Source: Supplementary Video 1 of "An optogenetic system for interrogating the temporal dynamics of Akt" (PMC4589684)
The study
The authors build a light-controlled version of the kinase Akt for use in living cultured cells. The Akt kinase domain is fused to CRY2phr, the minimal light-sensitive domain of the plant protein CRY2 (CRY2-Akt). It is used together with Myr-CIBN, the N-terminal part of the plant protein CIB1 carrying a membrane-targeting sequence.

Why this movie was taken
It is part of the basic test of the tool with light given globally, rather than to a small region. A living HEK293 cell expressing both constructs was stimulated with 440-nm laser light for 5 s. Red is CRY2-Akt labelled with mCherry; Myr-CIBN was labelled with Venus, but no green signal is evident in the two frames checked. Single panel, confocal microscope, 60x objective. The printed clock runs from 00:00 to 08:29, apparently min:s, over 200 frames (about 2.6 s apart if evenly spaced). The moment of the light stimulus within the movie is not stated. Scale bar 5 µm.

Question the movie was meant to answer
Does the distribution of CRY2-Akt in the cell change after the light stimulus, and if so where, how fast and for how long?

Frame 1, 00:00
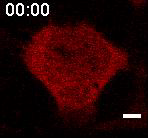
Akt is a kinase that normally waits in the cytosol until growth factors activate PI3K. PI3K makes the lipid PIP3 in the plasma membrane, Akt's PH domain binds it, and PDK1 and mTORC2 phosphorylate the kinase there. This HEK293 cell carries a version that replaces the lipid step with light. Myr-CIBN sits on the membrane as an anchor, and the Akt kinase domain is fused to CRY2phr. From other work, blue light excites the flavin in CRY2, which then binds CIBN within seconds and also tends to self-associate; in the dark it relaxes over minutes. A 5 s pulse of 440-nm light therefore tests whether CRY2-Akt moves to the membrane, and whether it returns without further light.

For now CRY2-Akt appears to be in its unbound, dark-like state. Its mCherry signal fills the cytoplasm with no continuous bright rim at the cell edge, as expected of a soluble protein. It is strongest in the cytoplasm at the flanks and lower in a broad central-to-upper region, probably the nucleus, while small dark spots are probably organelles that exclude it. Some weak membrane binding could be hidden by the noise. The Venus anchor is not visible, so its position is assumed.

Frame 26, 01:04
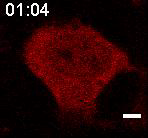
CRY2-Akt stays soluble through this first minute. Its mCherry signal still grades smoothly to the cell edge, with no membrane rim, no clusters and no clear loss from the cytoplasm. Because photoexcited CRY2 binds CIBN within seconds in other work, the 440-nm pulse has probably not been given yet, though a failed response would look the same. It also suggests that the light used to image mCherry does not noticeably trigger the switch, as expected since CRY2 absorbs blue light, so this stretch works as a dark baseline.

The dimmer central region keeps its place, supporting its reading as the nucleus. The fusion, roughly 120 kDa, is probably too large to diffuse freely through nuclear pores. The dark patch that persists within this region is more likely a nucleolus than the cytoplasmic organelle suggested earlier. Meanwhile the cell's pointed flank draws out a faint, thin process, probably ordinary edge movement unrelated to Akt.

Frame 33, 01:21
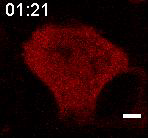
CRY2-Akt remains soluble, with no visible redistribution over these 17 s. Its mCherry signal still fills the cytoplasm without a membrane rim or clusters, and the cytoplasm has not dimmed as it would if much of the protein had moved to the Myr-CIBN anchor. Given how quickly CRY2 binds CIBN in other work, the pulse has probably still not been delivered. The signal has fallen only about 3% since the start, so imaging bleaches little mCherry, and a later cytoplasmic loss over a similar time would be easier to attribute to translocation.

The nucleus keeps a lower signal that is still well above the surroundings of the cell. Some CRY2-Akt may therefore be inside it, although out-of-focus cytoplasm could contribute, and the probable nucleolus stays darker still. The thin process at the pointed flank, which had grown by about 1.5 µm, does not lengthen further. The cell was therefore already moving its edge in the dark, without recruited Akt.

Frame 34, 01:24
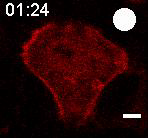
CRY2-Akt has moved from the cytosol to the plasma membrane, within about 3 s on the clock. The disk that now appears probably marks the 440-nm pulse, so the earlier frames were indeed a dark baseline. Its mCherry signal now lines much of the cell edge, most sharply along the flanks and tapering sides, while the cytoplasm just inside has dimmed. Bleaching could explain the dimming but not the brighter rim. Photoexcited CRY2 is probably being captured by Myr-CIBN, with diffusion over a few micrometres fast enough to supply it. The patchy rim may reflect uneven anchor or sloping membrane.

The nucleus, previously dimmer than the cytoplasm, now matches or exceeds it around the dark nucleolus. This supports a nuclear pool of CRY2-Akt that exchanges too slowly to reach the anchor. The cell's outline barely changes. Recruitment should expose the kinase to PDK1 and mTORC2, but its activation is not shown here.

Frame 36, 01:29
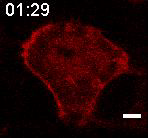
CRY2-Akt stays bound at the plasma membrane as the light goes off, so capture does not need continuous illumination. The pulse marker spans two frames and is gone by 01:29, which fits a 5 s stimulus. Photoexcited CRY2 probably remains in its CIBN-binding state, which in other work decays over minutes (PMC10656424).

Most of the move was complete in the first 3 s. Since then the mCherry rim has become only slightly thinner and crisper along the tapering sides, while the cytoplasm between them has dimmed a little further, as if the last soluble CRY2-Akt were being collected. The nucleus keeps its signal and stands out more against this depleted cytoplasm, strengthening the case for a slowly exchanging nuclear pool.

CRY2-Akt also collects inside the cell. Beside one tapering side, an organelle about 2 µm across that excluded the soluble protein in the dark is now outlined by a bright ring, so its membrane probably carries Myr-CIBN; a vacuole or large endosome would fit. The bright patch below the nucleus could be similar endomembrane or CRY2 clusters, which this movie cannot yet separate. The cell shows no clear shape response.

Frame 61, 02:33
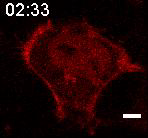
CRY2-Akt stays at the plasma membrane for more than a minute after the light ends, so this is a lasting bound state outliving the 5 s pulse. The mCherry rim remains strong along the flanks. The cytoplasm between the blunt flank and the nucleus had emptied to about a third of its dark level by 01:45 and has hardly refilled, as it would if CRY2 had largely reverted and let go of CIBN. The nucleus keeps its signal, so it has drained little if at all.

The cell edge now becomes active. Fine, filopodium-like spikes stand out along the blunt flank from about 01:35, and from about 02:02 the pointed flank on the opposite side extends the thin process it had begun before the pulse, by 2-3 µm. Membrane-bound Akt may be promoting actin remodelling, as Akt can in other cells, but this process predates the light, so spontaneous protrusion is possible, and the membrane-bound label also makes thin processes easier to see.

The patch just below the nucleus persists and becomes somewhat more distinct, perhaps endomembrane carrying Myr-CIBN, though CRY2 clusters remain possible. The ring around the organelle beside the tapering side fades, so that organelle has probably moved or left focus.

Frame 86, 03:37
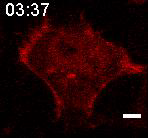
CRY2-Akt is still mostly held at the plasma membrane about two minutes after the pulse, but the first release has begun. The mCherry rim still outlines the flanks and tapering sides, though it looks patchier along the blunt flank. The nucleus stands out less because the cytoplasm beside it is refilling, having regained roughly a tenth of the signal it lost. The nucleus itself has lost only a few per cent, no more than bleaching would take, so its pool shows no clear drain toward free anchor.

The patch below the nucleus condenses into a compact bright spot. A second appears at about 03:00 beside the nucleus, toward the blunt flank, and a fainter third lies near the first; all remain at 03:37. With so few spots, all close to the nucleus, endosomes or Golgi carrying Myr-CIBN seem likelier than general CRY2 clustering.

The cell keeps remodelling its edge. Spikes on the side away from the tapering end lengthen, and the blunt flank becomes more angular. The tapered process reaches the edge of the field by about 03:00, so any further lengthening cannot be seen, while the tapering end partly withdraws. Whether Akt drives this remains untested.

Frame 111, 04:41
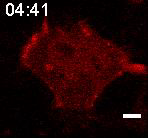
CRY2-Akt continues to leave the membrane gradually, now three minutes after the pulse. The cytoplasm beside the nucleus has regained roughly a quarter of the signal it lost, and the mCherry rim along the tapering sides is thinner and weaker than a minute ago. Bleaching alone would dim the cell without refilling the cytoplasm, so some CRY2 has probably reverted in the dark and let go of CIBN, which in other work takes minutes.

Release is far from complete. The nucleus is still about one and a half times as bright as the cytoplasm beside the blunt flank, whereas in the dark it was dimmer. The blunt flank, the spike above it and the tapered process opposite stay bright, perhaps because folded or thin regions pack much membrane into little volume.

The spots below the nucleus and toward the blunt flank vary in brightness and shift slightly, but both persist. Mobile endosomes moving near the focal plane would fit, though CRY2 clusters remain possible. The tapering end withdraws further, and the far part of the tapered process fills out.

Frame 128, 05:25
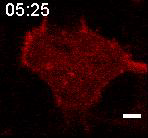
CRY2-Akt keeps leaving the membrane gradually, now four minutes after the pulse. The cytoplasm has regained about a third of its lost signal, and the mCherry rim along the tapering sides is weak, though still traceable in places. The nucleus stands out less but is still about 1.3 times as bright as the cytoplasm beside the blunt flank, so most of the kinase that moved has not yet returned. This fits slow dark reversion of CRY2 and release from CIBN, with bleaching adding a little to the fading.

The blunt flank and tapered process stay bright. The blunt flank is also protruding: its shoulder fills out below the spike and squares off, while a second spike sharpens farther along the edge. Actin-driven ruffling there could concentrate labelled membrane, so brightness need not mean slower release.

The spot below the nucleus persists, at times as a pair, which favours mobile endomembrane.

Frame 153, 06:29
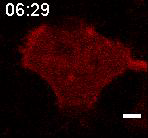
CRY2-Akt is now about halfway back to its dark distribution, five minutes after the pulse. Its mCherry signal fills the cytoplasm between the tapering sides almost evenly, with little of the earlier rim, and the cytoplasm beside the blunt flank has regained about half of what it lost. The nucleus around the nucleolus now roughly matches that cytoplasm: it is no longer brighter, as after the pulse, but not yet dimmer, as before it. Bleaching alone would not shift this balance, so it supports CRY2 reverting and leaving CIBN. The pace fits other work, where CRY2-CIB1 pairs have a half-life of about 5-6 min in the dark (PMC10656424).

The blunt flank still has a bright edge, but it becomes softer and patchier after about 06:08, so the last enriched membrane may be losing label too. The tapered process stays bright.

The cell also remodels its edge: the spike above the blunt flank shortens and is gone by 06:29, the second broadens into a small ruffle, and the shoulder beside the tapered process fills out. Protrusion therefore continues elsewhere as recruitment fades, which does not suggest a simple link to membrane-bound Akt.

The spot below the nucleus persists, favouring a long-lived endomembrane structure.

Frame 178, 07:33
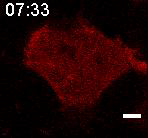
CRY2-Akt continues its slow return six minutes after the pulse. The cytoplasm beside the blunt flank has regained a little over half of its lost signal and has just become brighter than the nucleus, the first return of the dark-state contrast. Its mCherry signal is even across the cytoplasm, with no sustained rim along the tapering sides. This fits continuing reversion of CRY2 and release of CIBN, but the nucleus was clearly dimmer than this cytoplasm before the light, so recovery is not complete.

The blunt flank now changes direction: its edge is ragged with short spikes until about 06:49, then smooths, rounds and withdraws by roughly 1 µm. Its upper part stays bright, but as a broad band rather than a thin line, so thick or folded cytoplasm may contribute alongside any remaining membrane-bound kinase. Meanwhile, small protrusions form on the shoulder above the tapered process, which narrows near its base and bends. Edge activity is thus shifting between sites, as spontaneous actin turnover would produce, and a direct effect of Akt remains unproven.

The spot below the nucleus persists through to 07:33, still clearly brighter than the cytoplasm around it.

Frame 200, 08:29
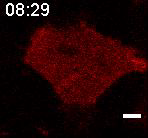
CRY2-Akt ends the movie much of the way back to its dark distribution, seven minutes after one 5 s pulse. Its mCherry signal fills the cytoplasm, the nucleus is again slightly dimmer than the flanks, and the bright band along the blunt flank blends into the cytoplasm. The cytoplasm there has regained about 60% of what it lost, or nearer 80% if the slow fading of the nucleus measures bleaching. Capture thus took about 3 s, while release took several minutes, as expected if slow dark reversion of CRY2 sets the duration. The tapered process stays bright, so some residual binding or densely packed membrane remains possible.

The spot below the nucleus persists, and the one toward the blunt flank becomes prominent again from about 07:50; both are visible until about 08:26. The first has lost about half of its peak excess over the cytoplasm. It brightened when the light came on and has weakened slowly, so CRY2-Akt bound to Myr-CIBN on endomembrane, or a CRY2 cluster, is likelier than a deposit unrelated to light. In another movie of this study, what appears to be the same cell has little of this spot before a new pulse and regains it afterwards.

The cell keeps remodelling its edge: a thin spike sharpens on the upper shoulder and then shortens, and the tapered process broadens at its base. Without an unstimulated control, this cannot be assigned to Akt.

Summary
In this HEK293 cell, light replaces the PIP3 signal that normally brings Akt to the plasma membrane. Blue light excites CRY2phr, which then binds the Myr-CIBN anchor, and dark reversion releases it. Until 01:21, CRY2-Akt was soluble: its mCherry signal filled the cytoplasm without a rim and was lower in the probable nucleus. At 01:24, when the pulse marker appeared, the kinase lined the cell edge, the cytoplasm had lost over half its signal, and the nucleus was unchanged. A ring also formed around an organelle beside one tapering side. The cytoplasm reached about a third of its dark level by 01:45 and stayed there for nearly a minute. Release was then gradual: the cytoplasm had regained about a tenth of its loss by 03:37, a third by 05:25, half by 06:29 and 60-80% by 08:29, probably through CRY2 reversion. Meanwhile the cell extended spikes and a tapered process, the latter begun before the pulse, without an established link to Akt. Membrane recruitment should permit phosphorylation, but kinase activity was not measured.

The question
Yes. CRY2-Akt moves from the cytoplasm to the plasma membrane, as the frames at 00:00 and 01:24 show, and 01:21 places most of the change within about 3 s. It stays almost fully enriched there for about a minute (02:33) and strongly so for two (03:37). About half has returned five minutes after the pulse (06:29), and the nucleus becomes dimmer than the flank cytoplasm again only at about 07:30. Return is still incomplete at seven minutes (08:29). This agrees with a CRY2-CIB1 half-life of about 5-6 min and full return in about 10 min in HEK293T cells (PMC10656424). The movie answers where and how fast clearly for this cell. It answers how long only partly, because it ends before full recovery, bleaching makes the recovered fraction uncertain, and the tapered process stays bright. Dependence on CIBN is inferred, since the anchor is not visible and there is no control without it.

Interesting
First, the nucleus keeps its mCherry signal while the cytoplasm beside it loses about two thirds (01:24 to 01:45), and afterwards fades only about as slowly as bleaching would make it. A nuclear pool of CRY2-Akt probably exchanges too slowly to reach the anchor. I am fairly confident, because out-of-focus cytoplasm would have dimmed too, although recruited membrane above and below could partly offset this. Z-stacks with a nuclear marker, nuclear photobleaching and a fusion with a nuclear export signal would test it.

Second, spikes and a lengthening process become prominent within a minute of the pulse, and edge activity continues as the rim fades. Akt may promote actin remodelling, but my confidence is low: the process had begun to grow before the light, and better labelling of thin membrane is an alternative. Compare unstimulated, kinase-dead and Akt-inhibited cells using a separate membrane marker and an actin reporter.

Third, CRY2-Akt also gathers inside the cell with the light, as a ring around an organelle that excluded it in the dark and as spots beside the nucleus that outlast most of the rim. The ring makes endomembrane carrying Myr-CIBN likely. What appears to be the same cell in another movie of the study has little of the spot below the nucleus before a new pulse and regains it afterwards, so that spot is probably light-dependent; CRY2 clusters remain possible. Organelle markers, visible Venus and CRY2phr-mCherry without Akt would help separate these.

